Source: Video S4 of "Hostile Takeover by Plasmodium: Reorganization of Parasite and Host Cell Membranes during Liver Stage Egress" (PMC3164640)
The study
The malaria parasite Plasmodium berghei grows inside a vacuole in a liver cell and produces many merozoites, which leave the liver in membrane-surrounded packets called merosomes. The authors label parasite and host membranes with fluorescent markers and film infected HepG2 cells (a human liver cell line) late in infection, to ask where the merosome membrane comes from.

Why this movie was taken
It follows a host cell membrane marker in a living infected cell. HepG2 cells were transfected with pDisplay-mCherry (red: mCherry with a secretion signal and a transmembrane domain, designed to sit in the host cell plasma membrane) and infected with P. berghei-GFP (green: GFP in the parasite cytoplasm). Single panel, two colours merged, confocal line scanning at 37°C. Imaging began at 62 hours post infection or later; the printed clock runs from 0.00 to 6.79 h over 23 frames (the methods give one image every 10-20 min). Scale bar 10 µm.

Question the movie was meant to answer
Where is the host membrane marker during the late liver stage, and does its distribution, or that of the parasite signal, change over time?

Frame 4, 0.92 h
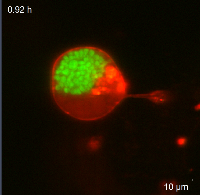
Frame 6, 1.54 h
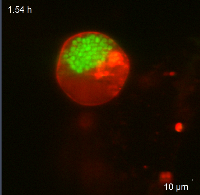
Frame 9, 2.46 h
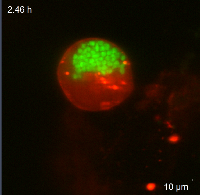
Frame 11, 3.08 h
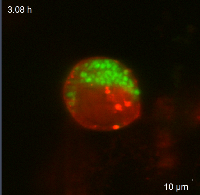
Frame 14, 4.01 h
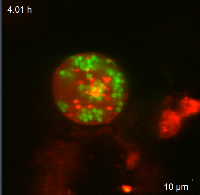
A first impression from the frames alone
The plasma membrane seems to retain diffuse mCherry for nearly 6 h after internal membranes fail. Frames: diffuse mCherry appears at 0.92 h, stays inside a sharp closed outline to 6.79 h and changes little until at least 4.01 h, while the surface line loses its marker. Inference: if this mCherry is soluble, the plasma membrane keeps a protein of under 30 kDa inside long after the PVM and host organelles leak. This would be selective permeabilization that spares the membrane needed as a merosome coat. It is functional evidence for that membrane, independent of its fading label.

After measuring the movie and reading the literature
Outer membrane holds protein in, but leaks slowly
After the parasite's vacuole bursts, a red protein suddenly fills the infected liver cell and about 60% of its brightness is still inside the cell's outer edge six hours later, which fits the source paper's own conclusion that the outer membrane stays largely intact while inner membranes fail.

When the vacuole holding the malaria parasites fails, does the liver cell's outer membrane fail too? The decisive tests, an impermeant dye during filming and photobleaching of the diffuse pool, cannot be run on these files, and one of four testable cells goes against full retention.

In Video S4 (one cell) the red marker first sits on the surface and in bright internal bodies. Between 0.61 and 0.92 h the interior fills with red about fourfold brighter above background. The fill is very even, and reaches the spaces between merozoites, which stay dark. The level is within about 17% of its start until 4.0 h, then falls to 60% by 6.8 h, inside a closed outline and without a rise outside. The first reader's observation holds, with slow loss at the end; the late interior is also patchier, so it need not be purely soluble protein.

Two other cells behave alike. About 5.5 h after spreading, S1 keeps 66% of its released Exp1-mCherry and 67% of its ordinary cytosolic GFP, while a neighbour's GFP is steady; S6 keeps 67% of its Exp1-mCherry. The S1 GFP matters, because it has no store to refill it. By about 11 h S1 has 36-38% left. Against this, the S2 cell loses at least half of its GFP and nearly merges with its surroundings by about 7 h, with neighbours unbleached. Rounding and focus may contribute, but it is a real exception.

So 3 of 4 cells show a substantial, slowly leaking or thinning barrier. Seen: diffuse protein held within the outline. Untested: that the red pool is soluble, any size limit, leakage of host organelles, and selective permeabilization as a cause.

The conclusion is not new. The source paper shows that fresh detached cells exclude propidium iodide at 65 h while about 30% admit it beyond 75 h, states that the host membrane stays intact for an extended period after merozoites enter the cytoplasm, and draws loss of membrane integrity as the last step in Fig. 7. A later paper restates preserved integrity and reports membrane proteins leaving the surface.

What remains is narrow: Display-mCherry passes through a diffuse phase that Fig. 5A shows but text and plot leave out, and protein levels decline by about a third over six hours in three cells. Photobleaching with propidium iodide present during filming would settle whether the pool is mobile and whether the membrane leaks.

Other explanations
1. Steady supply: granules keep releasing mCherry while it leaks. For: clipped pixels fall from 292 to 43 over frames 4-9 while the diffuse level holds. Against: S1 host GFP has no granule store and declines at the same rate. About 25% as a partial contributor. 
2. Immobile mCherry on debris or small vesicles. For: the fusion has a transmembrane domain, and the interior grows patchy late (0.231). Against: very even within one frame at 0.92 h (0.056) and between merozoites. About 15%, more for the last 2 h. 
3. Fast leakage in some cells, hidden by choosing single cells. For: S2. Against: S2 cell also rounds up and moves in depth; Fig. 1 counts of over 1,000 cells favour intact membranes at 65 hpi. About 15%. 
4. Out-of-focus light from granules or rim. Against: abrupt, sharp-edged, merozoites seen as dark holes. About 4% for the onset; granule haze does add to late values. 
5. Display rescaling or bleed-through. Against: background 10-15 across the step; parasite dark in red when green was saturated. Under 2%.

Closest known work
PMC3164640 (source, opened): nearest; same conclusion from propidium iodide exclusion, with the prolonged intactness of the host membrane stated and drawn. Left over: the diffuse phase of Display-mCherry and its slow decline. 
PMC5388802 (Burda 2017, opened by keyword passages): states that host membrane integrity is preserved during merosome formation and that membrane-anchored proteins leave the surface after vacuole rupture; no timing of soluble protein retention in the passages read. 
PMC4364735 (search result only): vacuole membrane disruption, not plasma membrane retention.

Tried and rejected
Checks: failed segmentations. A check: late outlines included debris; replaced by a check for the time course. Fixed patches in S1 and S6 replaced by tracked outlines. S2 was first counted as weak support; on rechecking it is counted against. GFP in gaps between S2 merozoites (59 to 45) is contaminated by parasite light in the green channel and not used. S1 area multiplied by level falls further than level alone, but its outline depends on a brightness threshold, so it is not used as a total. Whole-cell red sum in S4 is clipped.

